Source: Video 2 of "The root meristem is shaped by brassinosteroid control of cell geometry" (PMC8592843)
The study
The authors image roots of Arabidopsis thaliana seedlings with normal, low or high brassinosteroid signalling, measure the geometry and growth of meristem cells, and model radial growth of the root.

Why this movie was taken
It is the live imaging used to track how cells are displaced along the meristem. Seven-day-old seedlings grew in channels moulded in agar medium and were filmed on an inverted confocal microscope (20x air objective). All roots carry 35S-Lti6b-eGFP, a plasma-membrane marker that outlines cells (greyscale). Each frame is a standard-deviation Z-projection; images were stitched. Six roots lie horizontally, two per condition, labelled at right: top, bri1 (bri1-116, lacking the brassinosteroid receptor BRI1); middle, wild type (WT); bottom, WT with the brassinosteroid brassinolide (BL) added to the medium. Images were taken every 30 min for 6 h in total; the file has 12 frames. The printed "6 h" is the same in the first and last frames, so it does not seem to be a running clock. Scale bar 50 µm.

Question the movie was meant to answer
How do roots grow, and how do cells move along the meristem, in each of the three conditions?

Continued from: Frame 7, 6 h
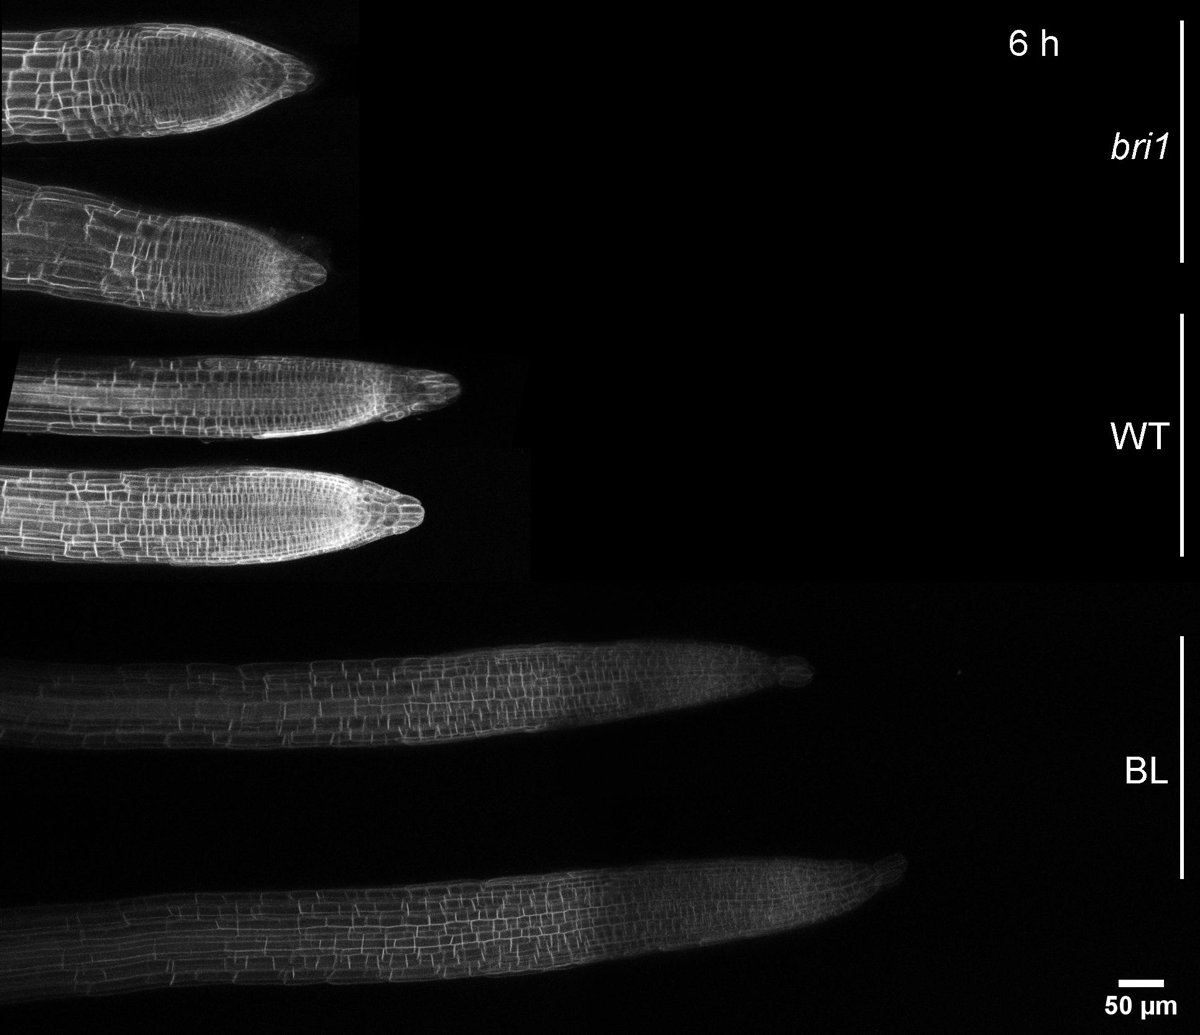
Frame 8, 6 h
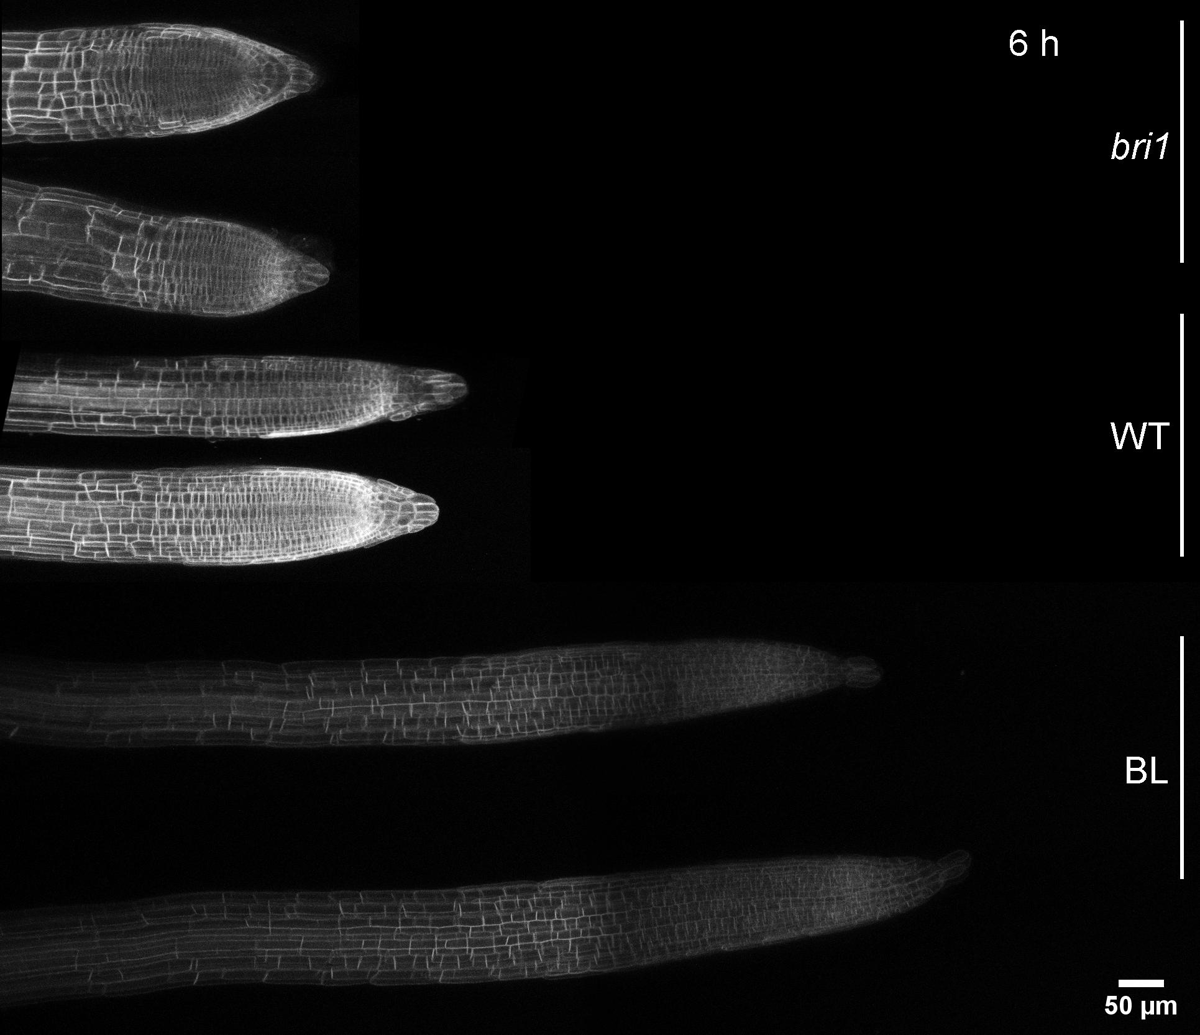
The BL roots are stretching progressively more toward the shoot, so elongation ramps up over a long zone rather than switching on sharply. In the upper root, cells about 260, 440, 590, 750 and 880 µm behind the tip move roughly 73, 66, 52, 32 and 17 µm, against 76 µm for the tip. The tissue between these positions therefore lengthens by about 4%, then 9%, 13% and 11% in this interval. The lower root gives nearly the same profile, so the pattern is not peculiar to one seedling. This fits turgor extending walls more readily as cells leave the meristem, but wall mechanics are not measured here. Cells near the rear limit of view move less than a quarter as far as the tip, so most of the drive is now visible.

The lower BL tip gains about 71 µm, down from about 78 µm. WT tips gain about 8 and 16 µm, and bri1 tips about 3–4 µm, without visible widening. In the faster WT root the rearmost visible cells now move only about half as far as the tip, so its elongation zone is coming into view too.

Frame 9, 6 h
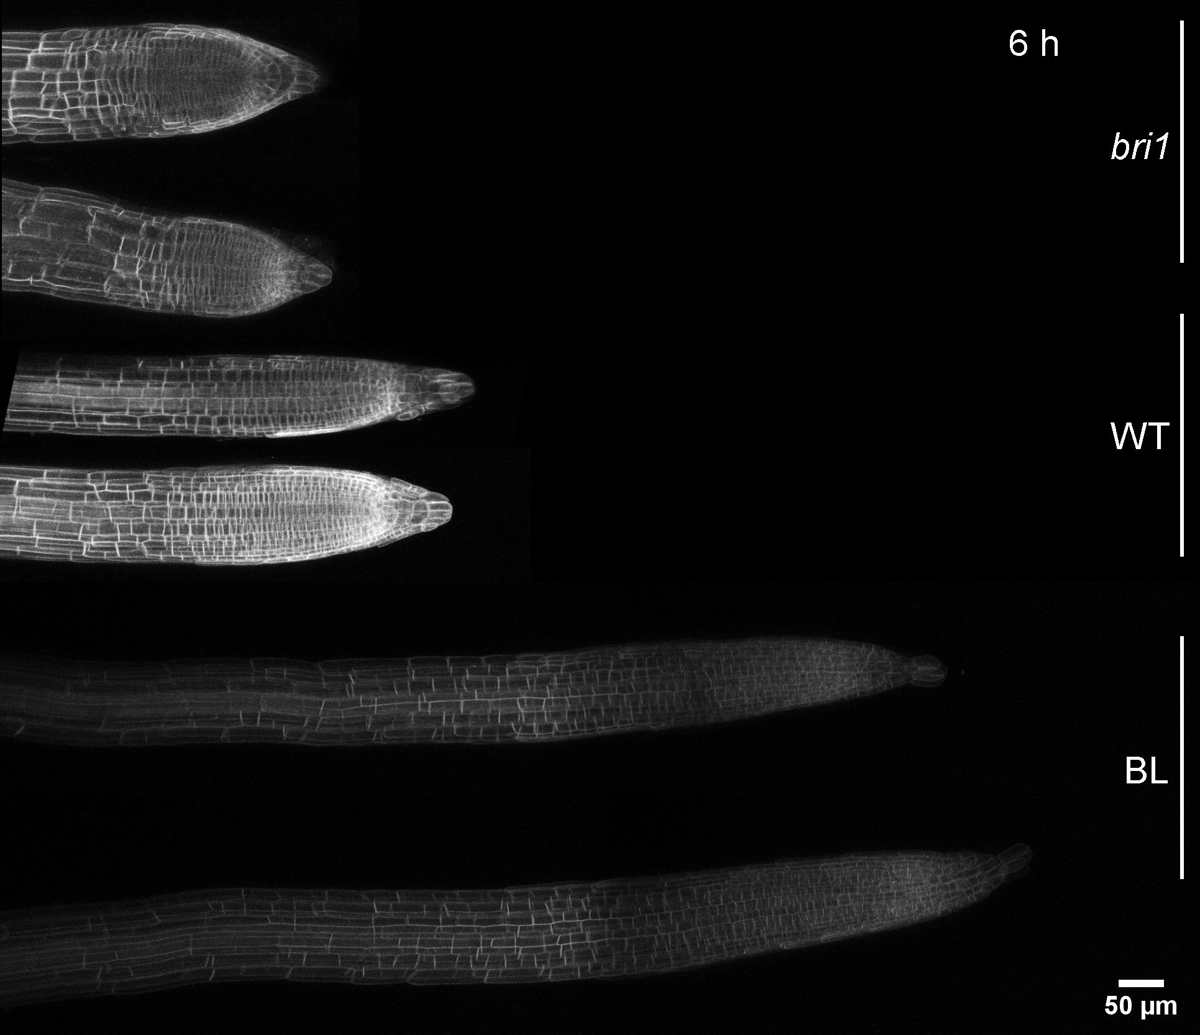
The BL roots stay in rapid elongation, with a decline in the lower one: the tips advance about 72 and 67 µm, the latter down from about 71 µm. The fall is small, and the frames do not show its cause.

In the lower BL root, cells about 260 µm behind the tip move roughly 64 µm, so its distal meristem is mostly carried, as in the upper root. In the upper root, cells about 600, 690, 760 and 870 µm back move about 48, 37, 29 and 14 µm. The tissue between the first and last of these lengthens about 13%, likely as turgor extends yielding walls. Cells about 960 µm back move only about 8 µm. Nearly the whole growth zone of this root is therefore in view, and cells farther back add little.

WT tips gain about 8 and 15 µm and bri1 tips about 3–5 µm, without visible widening.

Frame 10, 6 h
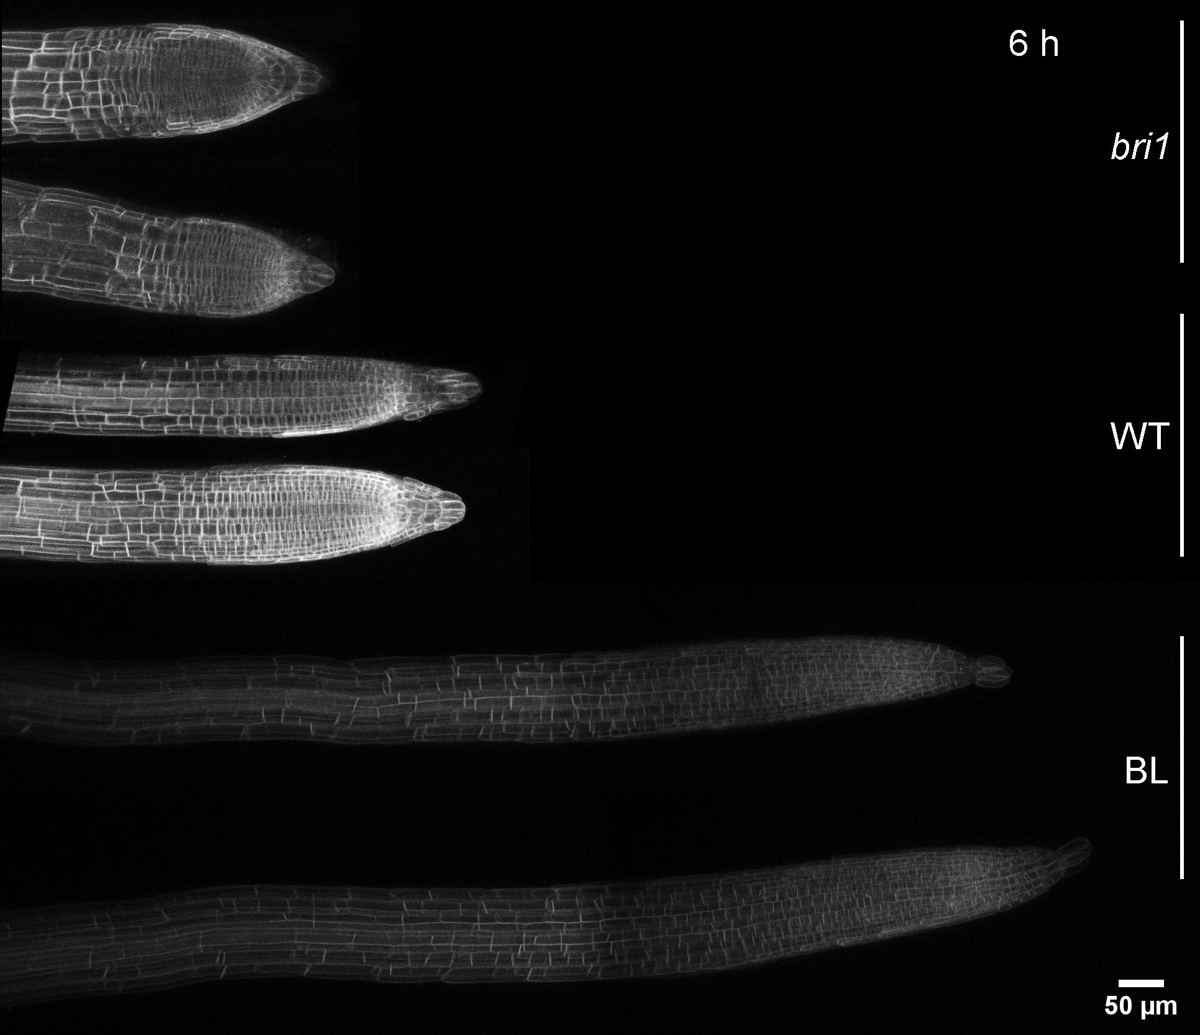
The BL roots keep their elongation zone working at a steady pace. The upper tip gains about 72 µm, unchanged from the last interval, and the lower about 67 µm, repeating its reduced step. Because the lower root's reduction persists, a modest real decline looks more likely than a one-interval effect of its curvature. The cause could be imaging stress, resistance in the channel or a changing hormone response, and the frames do not say which.

Cells about 275 µm behind the tip move about 68 µm in the upper root and about 62 µm in the lower, so both distal meristems are still mostly carried. In the upper root, cells about 650, 760 and 900 µm back move roughly 44, 27 and 14 µm. The tissue between the first two lengthens about 15%, and that between the last two nearly 10%, suggesting that successive cells stretch most as they pass roughly 600–800 µm from the tip, probably by turgor-driven wall yielding, and then slow. Cells beyond 1 mm move only about 6 µm.

WT tips gain about 7 and 14 µm; bri1 tips gain about 3 and 4 µm.

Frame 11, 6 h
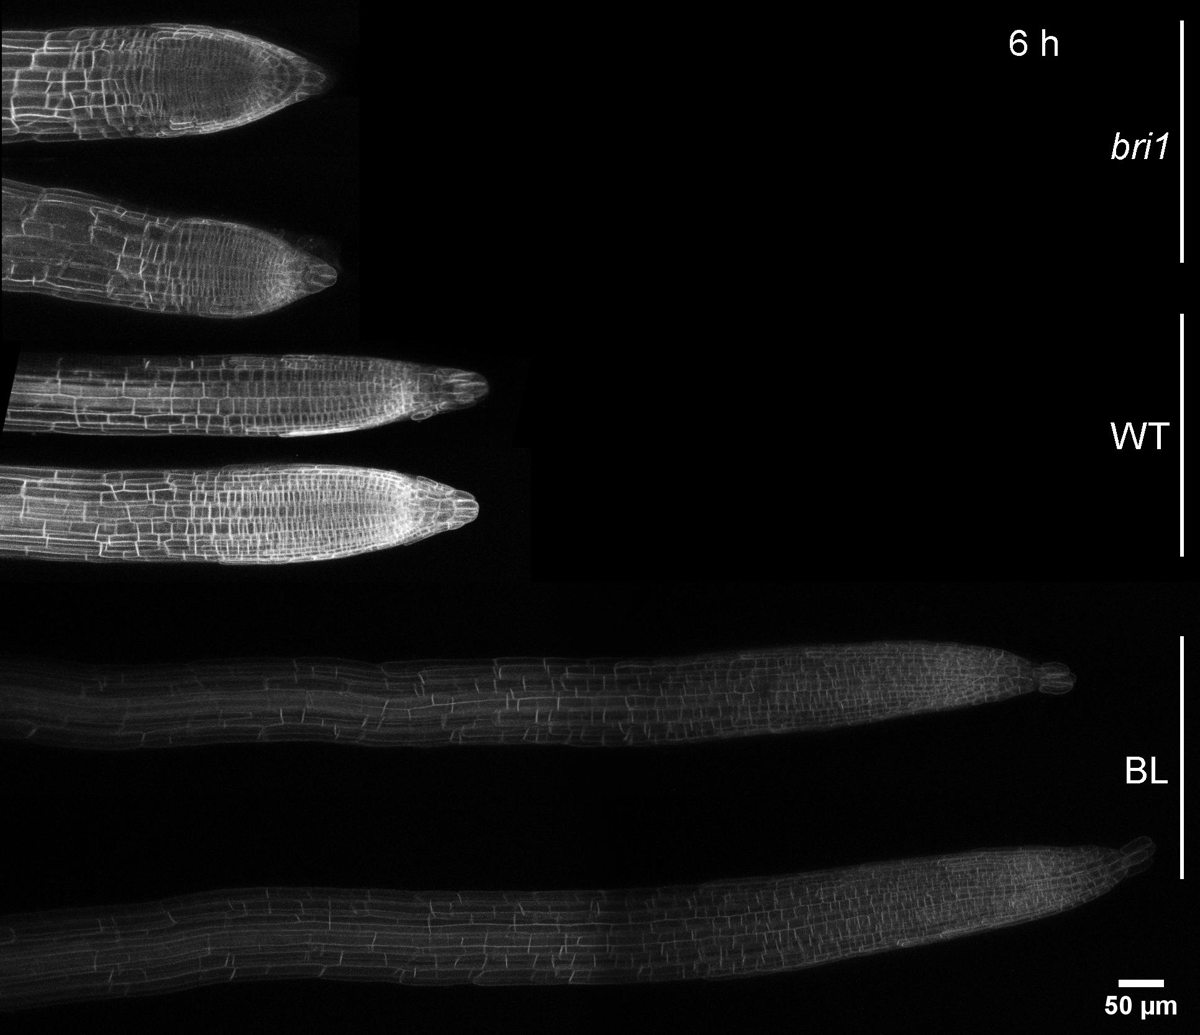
The BL roots keep elongating: the tips gain about 71 and 70 µm, so the lower root's decline has not continued. The faster WT root has eased from about 19 µm early on to about 15 µm now. Slowing in both conditions makes a shared cause such as imaging stress more plausible than a BL-specific one, though the slower WT root still gains about 8 µm.

In the upper BL root, cells about 590, 700 and 790 µm back move roughly 49, 37 and 26 µm. The tissue from 590 to 790 µm therefore lengthens about 12%, close to earlier intervals, and supplies about a third of the tip's advance. The lower root repeats this profile. Cells 280 µm back move about 67 µm, so the distal meristem is still mainly carried. Cells about 1.1 mm back move only about 7 µm, so very little of the drive comes from behind them.

The bri1 tips gain about 2 and 4 µm without visible widening. Summed so far, BL tips have advanced roughly 760 µm, WT about 75 and 170 µm and bri1 about 30 and 50 µm, a wide separation of BL despite two roots each.

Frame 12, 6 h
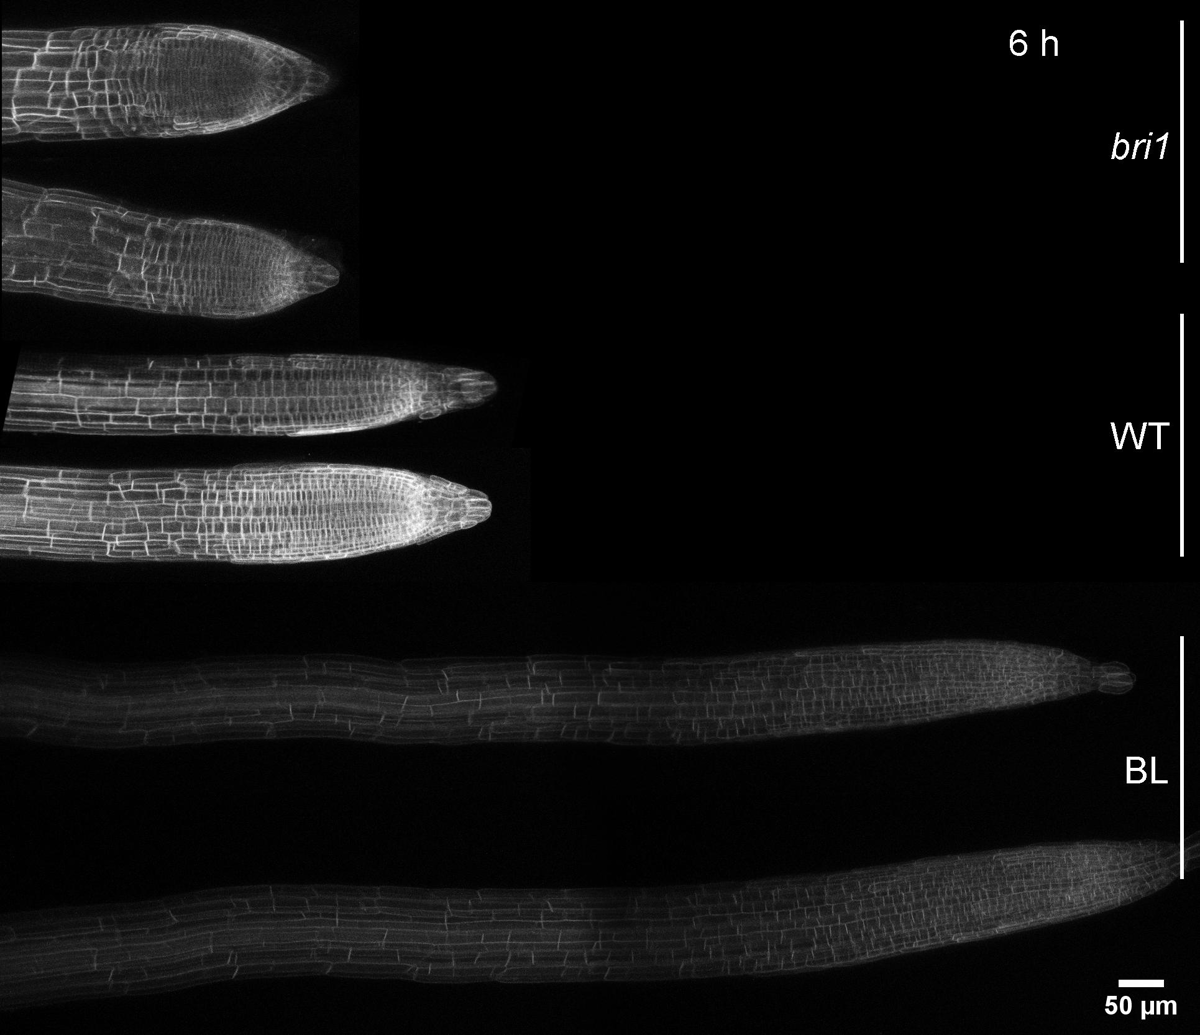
The brassinolide-treated roots end the movie still elongating quickly, and the whole growth zone of both is in view. The upper tip gains about 66 µm, and cells 290–350 µm back move about 61–63 µm. Cells about 640, 710 and 840 µm back move roughly 38, 28 and 14 µm. The tissue from 640 to 840 µm therefore lengthens about 12% and supplies over a third of the advance. Cells about 970 µm back move 6 µm and those beyond 1.1 mm about 1 µm or less. Elongation is thus ending roughly 1 mm behind the tip, where walls probably stop yielding to turgor. The lower tip leaves the field, but its cap and meristem move 61–64 µm with the same profile behind.

WT tips gain about 9 and 14 µm, and their growth zones are shorter. Forward movement falls to a quarter or less of the tip's by about 500 µm behind it. The bri1 tips gain about 3 and 4–5 µm without visible widening, and their movement falls to a third or less within about 350 µm of the tip. The ranking held throughout, although two roots per condition keep it modestly supported.

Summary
Meristem cells stay glued to their neighbours, so expansion between any cell and the tip carries them apart. The times here are inferred from frame order at 30-min steps, because the printed "6 h" never changes. Over about 5.5 h, the BL tips advanced roughly 820–830 µm, the WT tips about 85 and 185 µm, and the bri1 tips about 32 and 53 µm. BL roots gained about 74–94 µm per interval for the first 2.5–3 h, then eased to about 65 µm. Their distal 250–290 µm was mostly carried forward. Behind it the elongation zone came progressively into view in both roots. Tissue about 600–850 µm behind the tip stretched about 11–15% per interval, and by the end cells more than about 1.1 mm back barely moved, so elongation was finishing there. Probably turgor extended walls loosened through brassinosteroid signalling, but the movie shows expansion, not its mechanism. WT meristems also moved nearly as units, driven by cells about 300–500 µm behind the tip. The bri1 roots crept forward without measurable widening, their weak growth arising within about 350 µm of the tip. Divisions were not resolved.

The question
The movie answers this partly. It clearly ranks tip growth as BL > WT > bri1 for these six roots. BL separates throughout frames 1–12; the faster bri1 root (about 5 µm per interval) stayed below the slower WT root (about 7–9 µm), though not by much. In all three conditions cells near the tip share almost its full displacement, and cells farther back move progressively less. What differs is how far back the fall extends and how steep it is: about 1 mm in BL (frames 7–12 show this best), about 450–500 µm in WT and about 260–350 µm in bri1. Brassinosteroid level thus goes with a longer elongation zone, and BL cells in that zone also stretch faster. Part of the profile is cut off by the field in the faster WT root early on and in the first bri1 root. Slow growth within the meristem is near measurement error, radial growth was not detected over these hours, and two roots per condition limit generality.

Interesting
1. WT roots advanced only about 14–39 µm/h, below the roughly 100 µm/h reported for wild type in one imaging study (PMC10671601). The faster WT root and both BL roots also slowed by about a fifth, although the slower WT root did not. Imaging or channel stress may be restraining growth. I am confident of the rates but unsure of the cause. Unilluminated roots in the same channels, measured only at the start and end, would test this.

2. Both BL roots carry a small, narrow extension at the cap tip, knob-like in the upper one, and it persists while in view. Added BL might alter cap cell production or shedding. From other work, BES1 promotes and BZR1 suppresses columella stem cell differentiation (PMC4507784), and brassinosteroids promote lateral root cap proliferation (PMC13172465), so the expected direction is unclear. Confidence is low with two roots. Starch staining and cap-layer counts in many roots would test it.

3. The rear of both BL roots bends gently in late frames, and the upper one becomes wavy. Fast elongation against a resisting medium may buckle the root, or its sides may elongate unequally. I am fairly sure of the bending, not its cause. Varying agar stiffness while tracking both flanks would separate these explanations.

